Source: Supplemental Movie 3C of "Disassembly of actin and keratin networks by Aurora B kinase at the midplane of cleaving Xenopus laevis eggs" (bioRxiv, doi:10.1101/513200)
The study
The authors use actin-intact cytoplasmic extract from Xenopus laevis eggs, and fixed zygotes, to study how bulk cytoplasm is organised before cleavage, and what the Chromosomal Passenger Complex (CPC) and its kinase subunit AURKB do to cytoskeletal networks.

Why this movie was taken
It is a control reaction (no inhibitor) covering the later part of the reaction. Extract was triggered into interphase with calcium; microtubule asters grow from added anti-AURKA beads and meet their neighbours. Green is keratin (labelled anti-keratin IgG); red is the CPC (labelled anti-INCENP IgG, a probe that also promotes CPC auto-activation). Microtubules are not shown. One panel, wide-field fluorescence, 20x objective, squash about 20 µm thick between coverslips, 18-20 °C. The label reads 24-48 min; time zero is when the reaction was squashed and warmed. There are 13 frames, about 2 min apart if evenly spaced. Scale bar 100 µm. Bulk flow can shift the whole field.

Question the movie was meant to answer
How does keratin organisation change over time, if at all, and does any change relate in place and time to the CPC signal?

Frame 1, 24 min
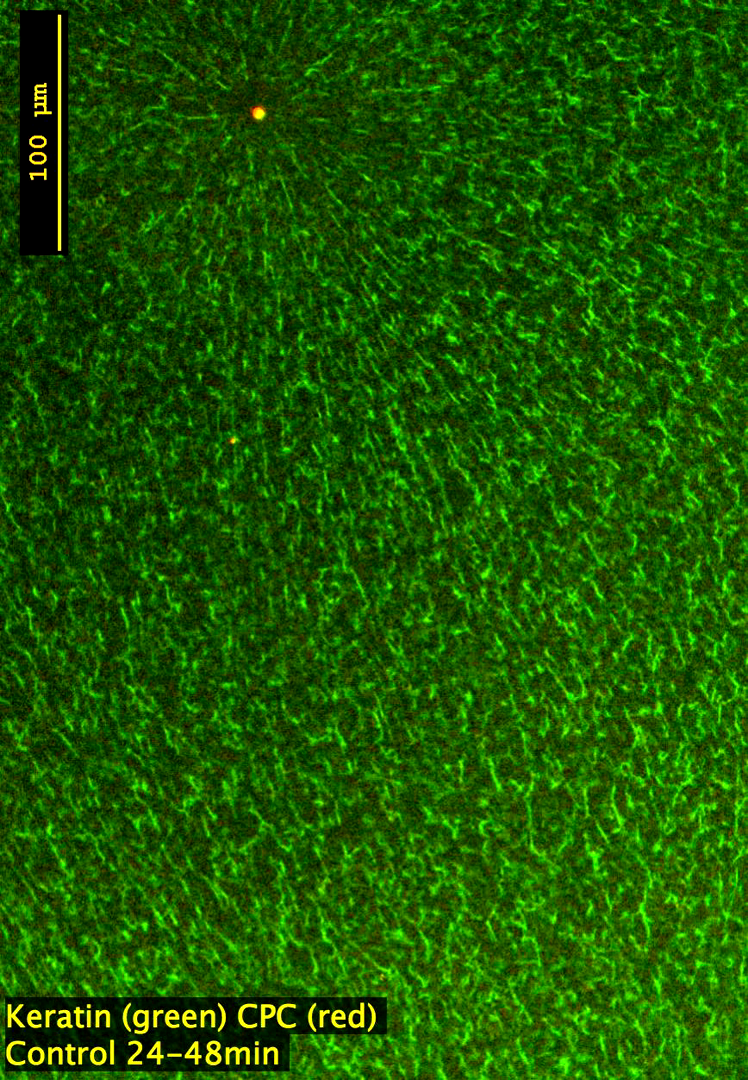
This is undiluted frog egg cytoplasm, still containing its actin, keratin, organelles and motors but no cell boundary. Calcium has released it into interphase, so anti-AURKA beads act like centrosomes and send out microtubule asters. In zygotes, where two such asters meet, the CPC is recruited to the antiparallel microtubule overlap and AURKB helps mark the future cleavage plane. The movie asks whether keratin, the egg's main intermediate filament, is reorganised where the CPC gathers.

At 24 min keratin is already polymerised into a dispersed network of short, separate filaments or thin bundles, mostly several micrometres long. Around the one bead in view they point radially, and this order persists for roughly 100 µm or more before giving way to more mixed, wavier orientations. The unlabelled microtubules probably impose it, by keratin binding to them or being carried along them. Keratin is sparser close to the bead, perhaps because it is carried outward or because dense microtubules leave less room.

The CPC has formed no band or line here. Its faint signal beyond the bead largely repeats the keratin filaments, so much of it is probably bleed-through rather than CPC on keratin. Any interaction zone is therefore not yet marked in this field, and this keratin is the baseline. The bead's own signal in both channels may be probe bound to its surface.

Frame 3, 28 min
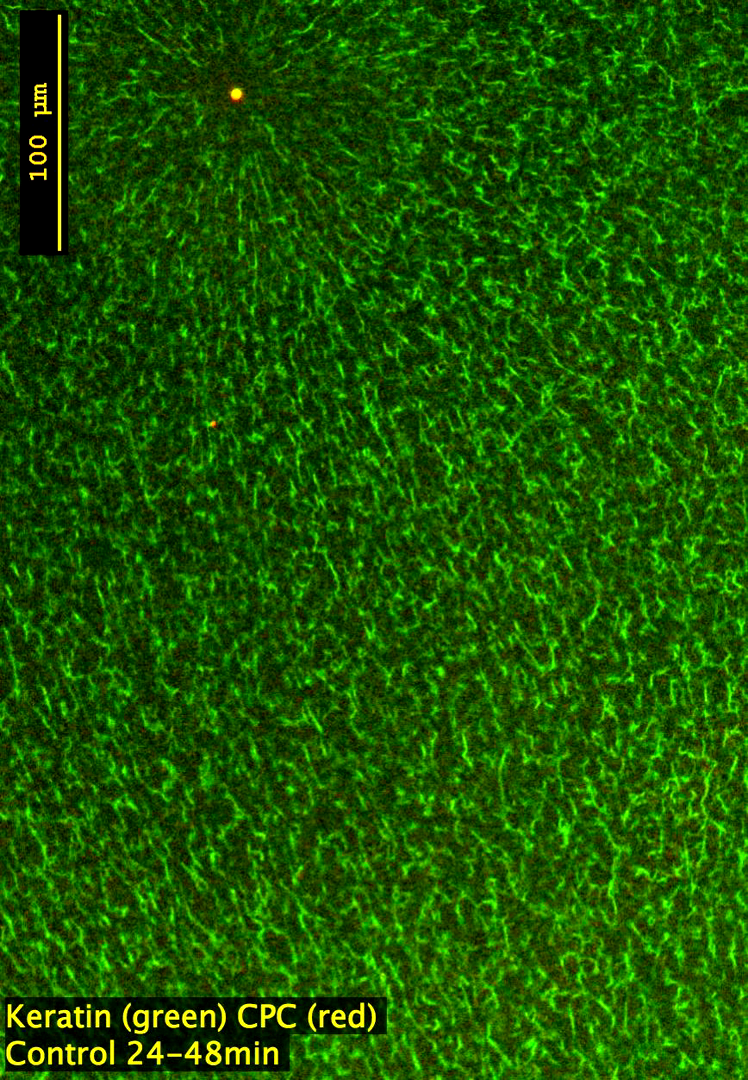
The keratin network is beginning to coarsen slightly while the aster's layout holds. Away from the bead, many filaments now look a little thicker, more curved and more often joined or kinked than at 24 min, with darker gaps between them. Short filaments are probably bundling side by side or annealing end to end, though a small focus change could contribute. Radial order persists near the bead, but farther out some of the long aligned runs have given way to shorter, more mixed orientations, as if microtubules now constrain keratin less there.

The bead and a small bright particle about 140 µm away shifted together by roughly 12 µm, partly reversing on the way, and kept their spacing. This is bulk flow of the cytoplasm, with no sign that the aster is moving through it or drawing that particle in.

The CPC may be making its first appearance at the far edge of the field, as a very faint, diffuse band about 350-420 µm from the bead, barely above background. Keratin contrast has risen about as much 150-200 µm from this trace as beside it, so the early coarsening is widespread and does not appear to spread from the CPC.

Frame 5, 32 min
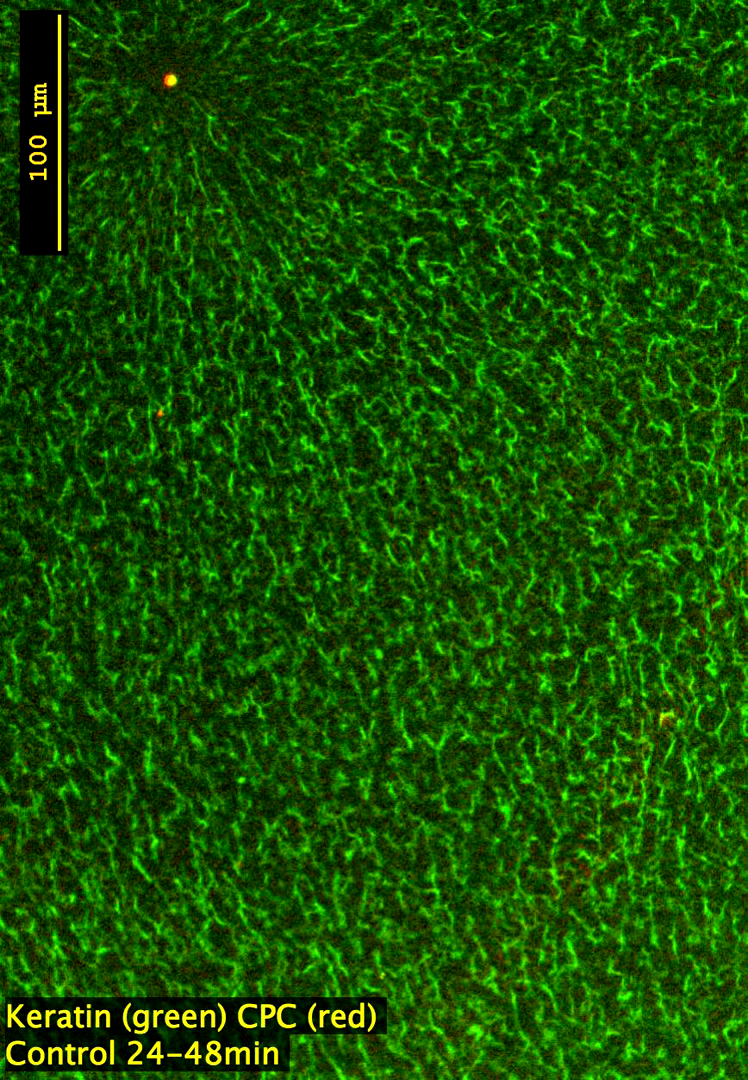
The CPC is gathering along a zone about 320-430 µm from the bead. The barely detectable band of 28 min is distinct by 30 min and has sharpened by 32 min into a faint, broken diagonal zone of small clusters, lying across the direction out from the bead. The clusters persist and travel with nearby keratin, so they are probably tethered to the network. This may be an early interaction zone, with the CPC recruiting to antiparallel microtubule overlaps and reinforcing itself by auto-activation, but neither the microtubules nor a second aster is visible.

Keratin keeps coarsening into thicker, curvier, more branched strands, and it does so to a similar degree beside the CPC and 150-200 µm away. Proximity to the CPC therefore does not explain this widespread change, and keratin in the new zone is neither cleared nor clearly bundled. Radial filaments still surround the bead, though they bend more farther out.

Bead, particle and distant keratin all drifted the same way by nearly 30 µm, faster after 30 min, so this is mainly bulk flow.

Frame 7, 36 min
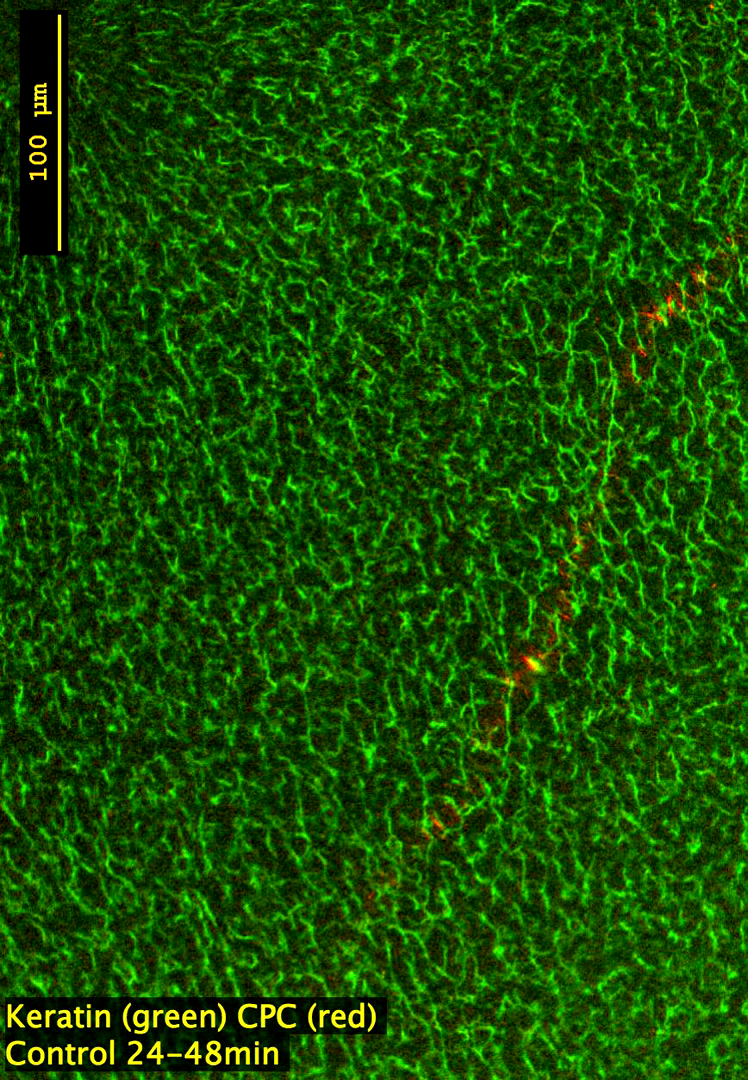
The CPC is concentrating into a midzone-like line. The faint zone seen at 32 min has become a narrow, broken line of short bundles, and its brightest cluster intensified in place relative to nearby keratin. Many bundles lie across the line, roughly along the direction out from the bead, as expected if the CPC is loading onto antiparallel microtubule bundles where two asters meet. Auto-activation probably sharpens it. This strengthens the interaction-zone reading, although microtubules and a second aster remain unseen.

Keratin still runs up to and through the line, with one long strand following it between CPC clusters, so there is no keratin-free gap yet. Keratin coarsening continues on both sides, with longer, more connected strands beyond the line. Bright overlap at the strongest cluster could be trapped keratin or probe aggregation.

Bead and cluster drifted together by about 20 µm until 34 min; flow then roughly doubled, carrying more of the line into view, so its added length is not all growth.

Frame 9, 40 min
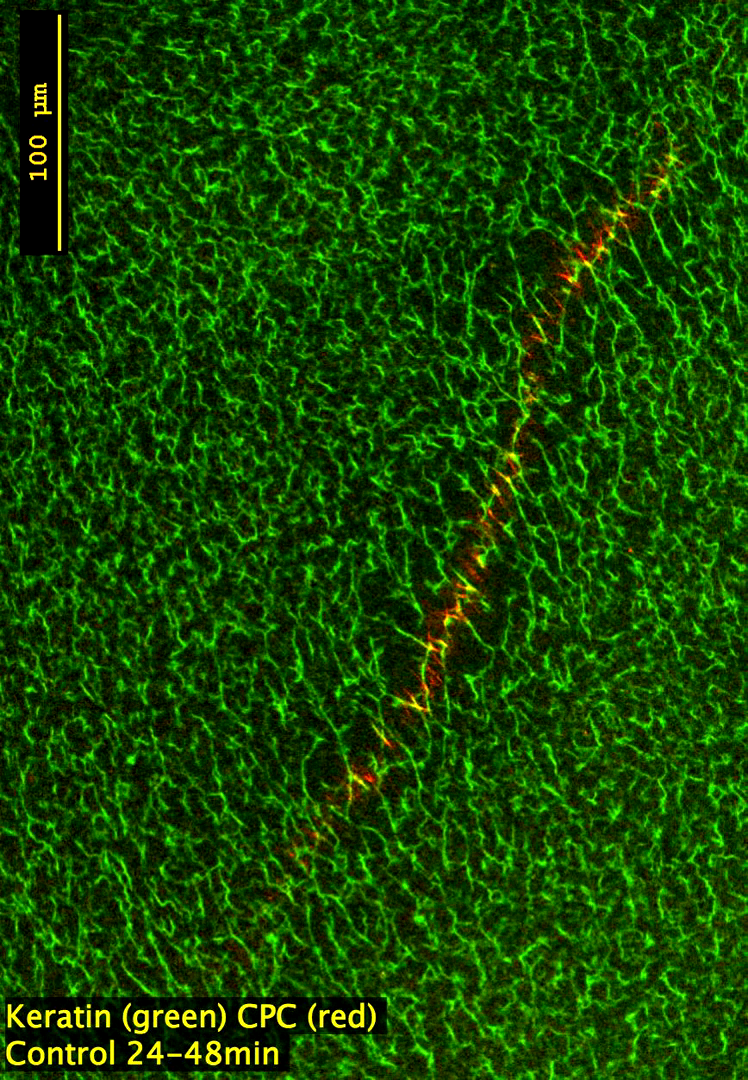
The CPC line is consolidating, and the keratin beside it is now starting to change locally. The CPC has filled nearly all the breaks present at 36 min, including the stretch where one long keratin strand followed the line. Short CPC bundles cross it along most of its length, consistent with continued loading onto antiparallel microtubules.

By 40 min dark, keratin-poor patches, roughly 10-20 µm wide, flank the line on both sides, mostly beside its stronger stretches; they were only hinted at by 38 min. Strands bordering them are longer, straighter and often steeply angled across the line, whereas distant keratin stays dense and tangled. Clearing is incomplete: keratin still overlaps CPC bundles on the line, perhaps retained on microtubules.

The keratin networks on the two sides are also moving apart. Bulk flow carries both the same way, but the bead-side network moved about 45 µm and the far side about 37 µm, so they separated by 7-8 µm, with the change concentrated within about 30 µm of the line. AURKB may be weakening the network by local filament disassembly so that it yields here, but pulling apart by the asters could by itself open gaps and straighten the strands between them.

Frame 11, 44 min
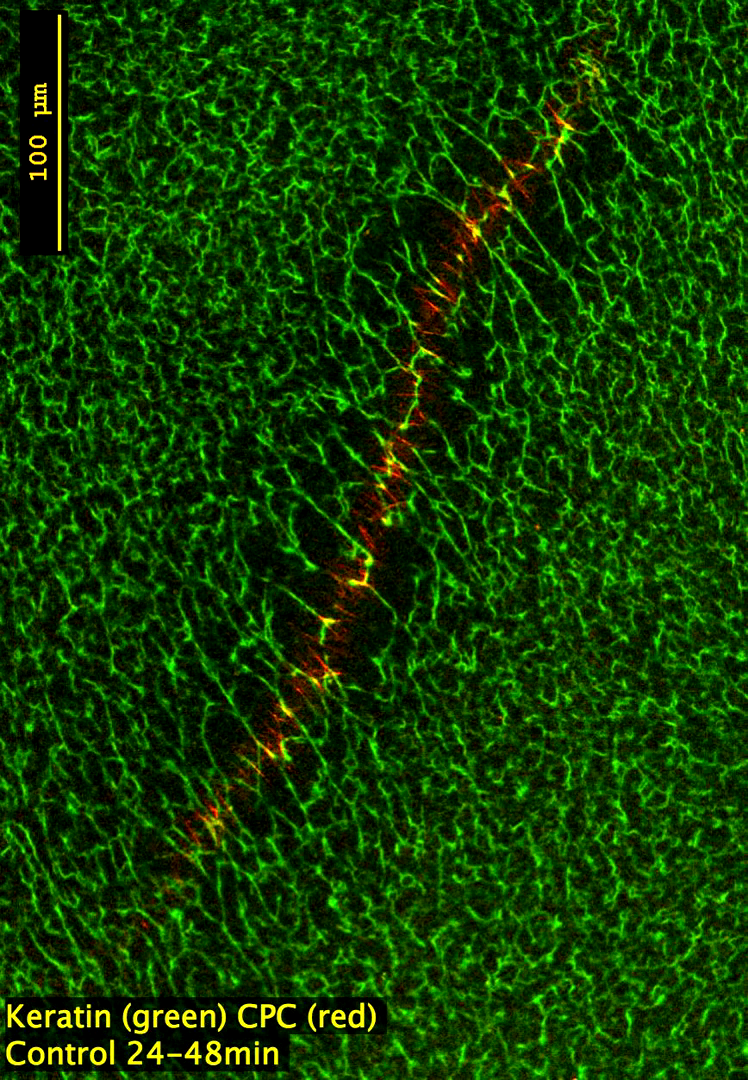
The keratin network is now opening along the CPC line as its two sides draw apart, and this local change has become dominant. The separate gaps of 40 min have widened and begun to merge into a keratin-poor zone on both sides, roughly 20-25 µm wide in places and closely following the line, while distant keratin stays dense and tangled. The CPC band has broadened slightly, with longer bundles crossing it, suggesting more loading along microtubules.

On top of the shared drift, the two sides separated by another 12-13 µm, faster than before and about 20 µm since 36 min. Each side moves almost as a block, so the absence of a dense rim does not exclude retraction. Keratin signal in the stretch between the receding sides, compared with distant keratin, has fallen about as much as this stretching predicts, so a net loss of filament is not shown.

The network is nevertheless failing at the CPC line. AURKB could weaken it there: vimentin and keratin 5 are known AURKB substrates [PMC8385403]. Gaps beyond the visible CPC could reflect diffusing kinase or phosphorylated substrate, or simply retraction.

The surviving strands are thicker and straighter, many spanning the gaps toward bright keratin nodes on the line. They are probably under tension, and may also be bundled or microtubule-bound.

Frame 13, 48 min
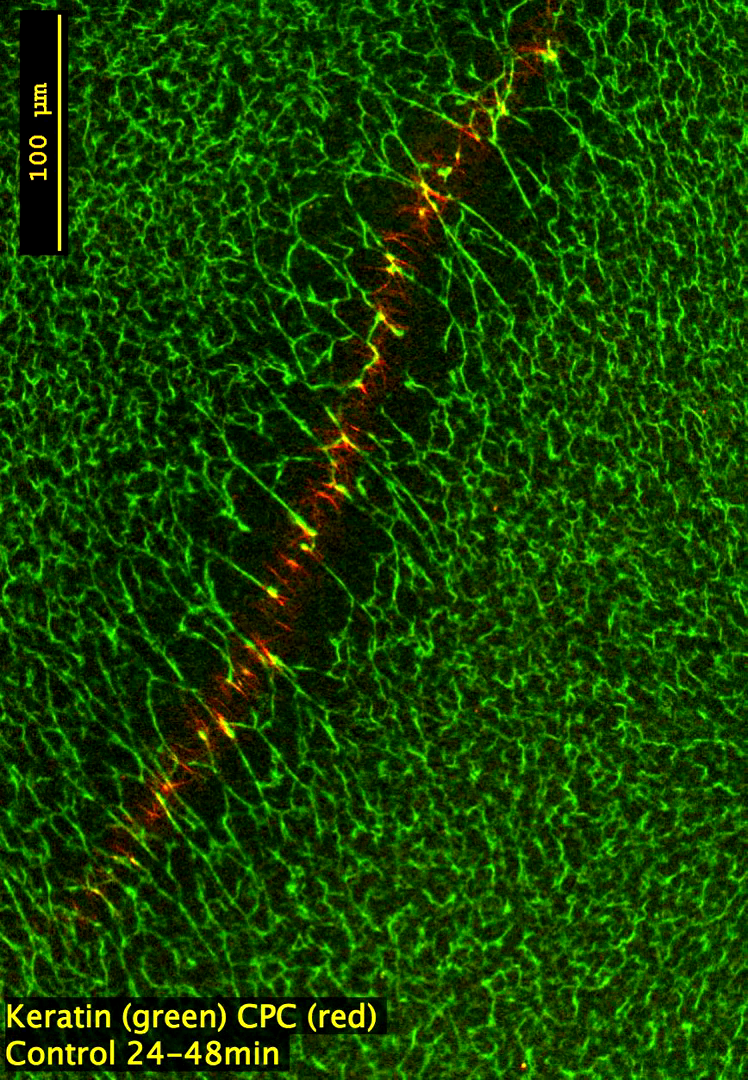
The keratin network keeps coming apart beside the CPC line. The cleared zone is now nearly continuous along most of the line, about 25-35 µm deep on each side where widest, while distant keratin remains dense. Some links between surviving strands are lost: a hooked strand joining two parts of one node at 44 min has separated by 46 min, and by 48 min several strands end on the line in a bright knot. This fits failure of the weaker connections, by disassembly or by breakage under tension, with knots of bundled keratin persisting, perhaps on microtubules.

The networks on the two sides separated by a further 9 µm, about 6 µm before 46 min and 3 µm after it, with the CPC line left between them. Since 36 min they have parted by nearly 30 µm, enough to account for much of the opening without a large loss of keratin. In related egg extracts, AURKB makes the midplane fluid and myosin-II drives cytoplasm away from it, leaving a thin layer of keratin aggregates at its centre [PMC13640693], much like this pattern.

CPC bundles persist; the extra haze at 48 min comes partly from a rise in brightness across both signals. Keratin opening thus follows the CPC in place and time, but this reaction alone cannot show cause. In a zygote, such a weakened zone would probably soften the cytoplasm ahead of the furrow.

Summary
Interphase egg cytoplasm first organises keratin around a microtubule aster, then the keratin network comes apart where the CPC gathers. At 24 min short keratin filaments radiate from the bead, probably guided by microtubules. From about 28 min the network coarsens widely into curvier, more connected strands. The CPC is barely detectable at 28 min, forms a faint, broken zone by 30-32 min and condenses by 36 min into a line of short bundles lying across it. This probably marks antiparallel microtubule overlap between two asters, although neither the microtubules nor a second aster is visible. Keratin gaps open beside the line by about 40 min, merge by 44 min and are nearly continuous by 48 min, about 25-35 µm deep per side where widest. Meanwhile the networks on the two sides move apart by nearly 30 µm (36-48 min), leaving straight strands and bright knots at the line. The likely explanation is that AURKB weakens the network locally and forces acting through the asters pull it open. In a zygote, this could soften the cytoplasm ahead of the furrow.

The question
The movie answers both parts clearly as a description, but only partly as to cause. Keratin changes in two ways. Coarsening is widespread and rises equally near and far from the CPC until about 34 min. Opening is local: at 36 min keratin still runs through the CPC line, whereas at 40, 44 and 48 min a growing keratin-poor zone follows that line. Clear gaps therefore trail the first distinct CPC zone by roughly 8-10 min. The opening accompanies separation of the two sides, and keratin signal between them falls about as much as that stretching predicts, so this movie shows network disruption but not net filament loss. Support for AURKB comes from the study's barasertib reaction, run in parallel with another control: keratin coarsens there too, but neither a CPC line nor a keratin gap is seen between asters.

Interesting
1. The two keratin networks retract from the CPC line almost as blocks, fastest at 40-42 min (about 7 µm in 2 min) and slower by 46-48 min. Related extracts show myosin-II-driven flow away from an AURKB-fluidised midplane [PMC13640693], and keratin moves with asters [PMC7759381]. The motion is firm, its motor here unknown. Test: inhibit myosin-II or dynein after the line forms, and ask whether gaps still open.

2. Keratin knots persist on the line, where CPC is strongest, while nearby keratin thins (44-48 min). Microtubule bundles may protect or collect keratin, or strands may recoil into knots; antibody crosslinking is an alternative. The observation is firm, its explanation uncertain. Test: image microtubules with directly tagged keratin, then depolymerise microtubules late.

3. The opening extends beyond the visible CPC bundles. Diffusible active AURKB or phosphorylated keratin could set its reach, but so could retraction. Test: map AURKB activity with a reporter and phospho-keratin staining, and measure keratin polymer while tracking landmarks.

